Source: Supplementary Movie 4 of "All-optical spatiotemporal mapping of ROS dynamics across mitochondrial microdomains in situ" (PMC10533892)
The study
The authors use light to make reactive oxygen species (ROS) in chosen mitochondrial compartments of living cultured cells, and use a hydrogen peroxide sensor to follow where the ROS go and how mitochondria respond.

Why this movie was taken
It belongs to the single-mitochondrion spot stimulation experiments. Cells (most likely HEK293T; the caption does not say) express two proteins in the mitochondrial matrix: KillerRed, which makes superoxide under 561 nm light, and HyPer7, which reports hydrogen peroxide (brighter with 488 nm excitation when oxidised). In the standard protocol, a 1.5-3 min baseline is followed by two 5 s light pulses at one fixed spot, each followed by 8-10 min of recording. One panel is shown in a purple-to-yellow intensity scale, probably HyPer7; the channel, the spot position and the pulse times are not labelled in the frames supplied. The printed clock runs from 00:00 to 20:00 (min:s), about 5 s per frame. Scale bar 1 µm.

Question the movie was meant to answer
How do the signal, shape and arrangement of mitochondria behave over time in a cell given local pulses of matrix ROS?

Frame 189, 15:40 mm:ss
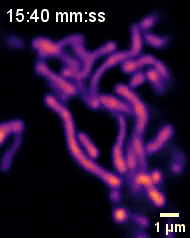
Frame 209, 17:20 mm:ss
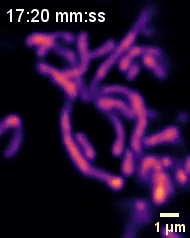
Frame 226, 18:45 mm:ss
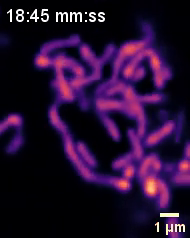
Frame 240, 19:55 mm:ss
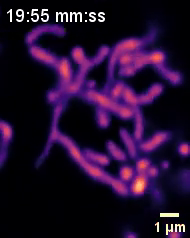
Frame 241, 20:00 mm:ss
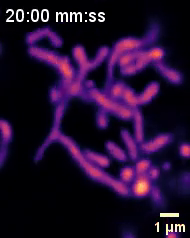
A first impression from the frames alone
About two minutes of contact without mixing, then rapid matrix filling: a stalled fusion that completes. Seen: the outlines join by 17:20 and the neck thickens, holds and thins. Notes from Supplementary Movie 1: the rod stays KillerRed-rich and the tubule almost empty until 19:30, then KillerRed rises about threefold along the tubule by 19:40. Established: free matrix protein equilibrates within seconds once matrices are continuous. Inference: the pair was docked, or had fused only its outer membranes, and a separate step opened the inner membrane. Bleached KillerRed acts here as an unplanned fusion tracer, giving a docking-to-mixing delay in a mitochondrion that has been oxidised twice.

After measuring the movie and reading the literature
Bleached mitochondrion refills, probably by fusion; stall unproven
In one event in one cell, a mitochondrion whose red matrix protein had been bleached regained some red protein along about 5 µm within about 10-30 s of touching unbleached neighbours, most simply by fusing with one of them; the pictures do not show that it had waited half-fused for two minutes.

Not tested: whether the two mitochondria overlapped only in depth, whether outer membranes had fused, and whether ROS mattered. The movies have one plane, no membrane marker, and I counted one filling event in one cell.

The question is whether an oxidised mitochondrion docks, waits, then merges its matrix. The main movie shows only HyPer7 but is an exact crop of Supplementary Movie 1, which also shows KillerRed. Light pulses bleached the struck tubule's KillerRed nearly to zero while neighbours kept theirs, so KillerRed can report matrix mixing.

Mixing is well supported in this one event. Lower-tubule KillerRed stays at or below 1.2 display levels in frames 207-234, then reaches 1.6 at 19:30, 2.6 at 19:35 and 4.9 at 19:55; the upper stalk rises first. By 19:35 the rise covers about 5 µm. A small bleached rod alongside stays empty. HyPer7 rises only about 13%, so focus cannot explain a fourfold gain. Counter-evidence: the farthest bins had already read up to 1.9 before filling, near other mitochondria.

The two-minute stall is not shown. The bridge predates 17:20, is weak then (0.3-0.4 of flanking brightness), strong for about 45 s from 17:45, falls to 0.5 at 18:40-18:50, and thickens to 0.82 just before KillerRed rises. Repeated approach followed by fusion fits at least as well. In the one earlier contact I measured, the same tubule lay against another KillerRed-rich mitochondrion for about 2 min 10 s (frames 103-129) with a brighter bridge (0.70-0.97) and no lasting gain. It showed a small passing rise, 3.0 to 4.3, that I cannot assign. After frame 129 that control is weak because pulse 2 bleached the partner. It shows that bridge brightness does not diagnose docking; it does not disprove docking here.

The donor is uncertain. The rise starts while the tubule meets the rod apex, but one frame later its top has swung to a third mitochondrion. Final KillerRed stays well below the rod's earlier level, so exchange was probably incomplete.

The paper reports hyperfusion from morphology and pictures this cell in Fig. 1d, where one panel resembles 19:40-20:00 by eye. I found no mention of KillerRed transfer in the passages read. Contact without protein mixing, and brief fusion with matrix exchange, are known. What remains is one example with an unplanned tracer.

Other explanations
1. Stalled fusion: docked or outer membranes fused from about 17:20-17:45, inner membrane opening about 19:25. For: some bridge signal throughout, late sharp KR onset. Against: neck falls to 0.5; bridge predates 17:20; 1 of 1 earlier comparable contacts gave no filling. That contact does not exclude it, since it too could have been docked and then parted. About 13%.
2. The third mitochondrion is the donor and rod contact irrelevant. For: the tubule arcs to it by 236, when much of the rise occurs; channel lag unknown. Against: KR began rising at 234-235 while the tubule met the rod/V apex and the stub was about 25 px (1.3 µm) away. About 15%; compatible with ordinary fusion but not with the first reader's donor.
3. Entry from the lower end, beside KR-containing mitochondria. For: far bins 1.8-1.9 at 232-233. Against: the upper stalk reaches 2.6 at 235, ahead of the lower tubule at 1.6. About 5%.
4. Artefact: focus, gain, bleed-through or an overlapping mitochondrion. Against: empty adjacent rod, falling background, KR following the tubule's outline; a 13% HyPer7 rise is too small. Under 5%.
5. Slow trickle through an open, very thin neck before 234, below about 1 display level: cannot be excluded.

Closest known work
Nearest: PMC3981180 (opened, passages): contiguous mitochondria equilibrate potential and pH without exchanging matrix paGFP. Same: contact without matrix mixing. Differs: no later filling; photoactivation, not bleaching. It also cites Liu et al 2009 'kiss-and-run', which allowed soluble matrix exchange; the id I tried for that paper was unavailable, so I have not read it.
PMC3359327 (opened, passages): fusion then fission within tens of seconds in HeLa, with a mito-DsRed/PAGFP mixing check; cites sequential, separable outer and inner membrane mergers. Same: brief fusion with matrix tracer. Differs: no ROS pulse.
PMC7299343 (abstract only): OPA1 docking and hemifusion separable from pore opening in vitro.
PMC10533892 (source, opened): hyperfusion from morphology; no single-event content mixing found.
Left as new: only one example in which bleached KillerRed reports matrix mixing in a twice-stimulated mitochondrion.

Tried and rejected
Tracing gave false upper-segment KR of 13-16 in frames 202-204 and 206; discarded as path failures. In the earlier contact, several frames after 132 (and 126) put the neck minimum at the path start (ratio 1.00), so those ratios are not used. My earlier statement of a 3 min control contact was too wide: only frames 103-129 have enough partner KR to be informative. The stimulation circle was masked. Composites of Movies 1 and 3 gave no obvious second KR transfer, but the search had no positive control and was not exhaustive, so it does not count as absence. No diffusion fit: 5 s frames and near-floor 8-bit values are too coarse.

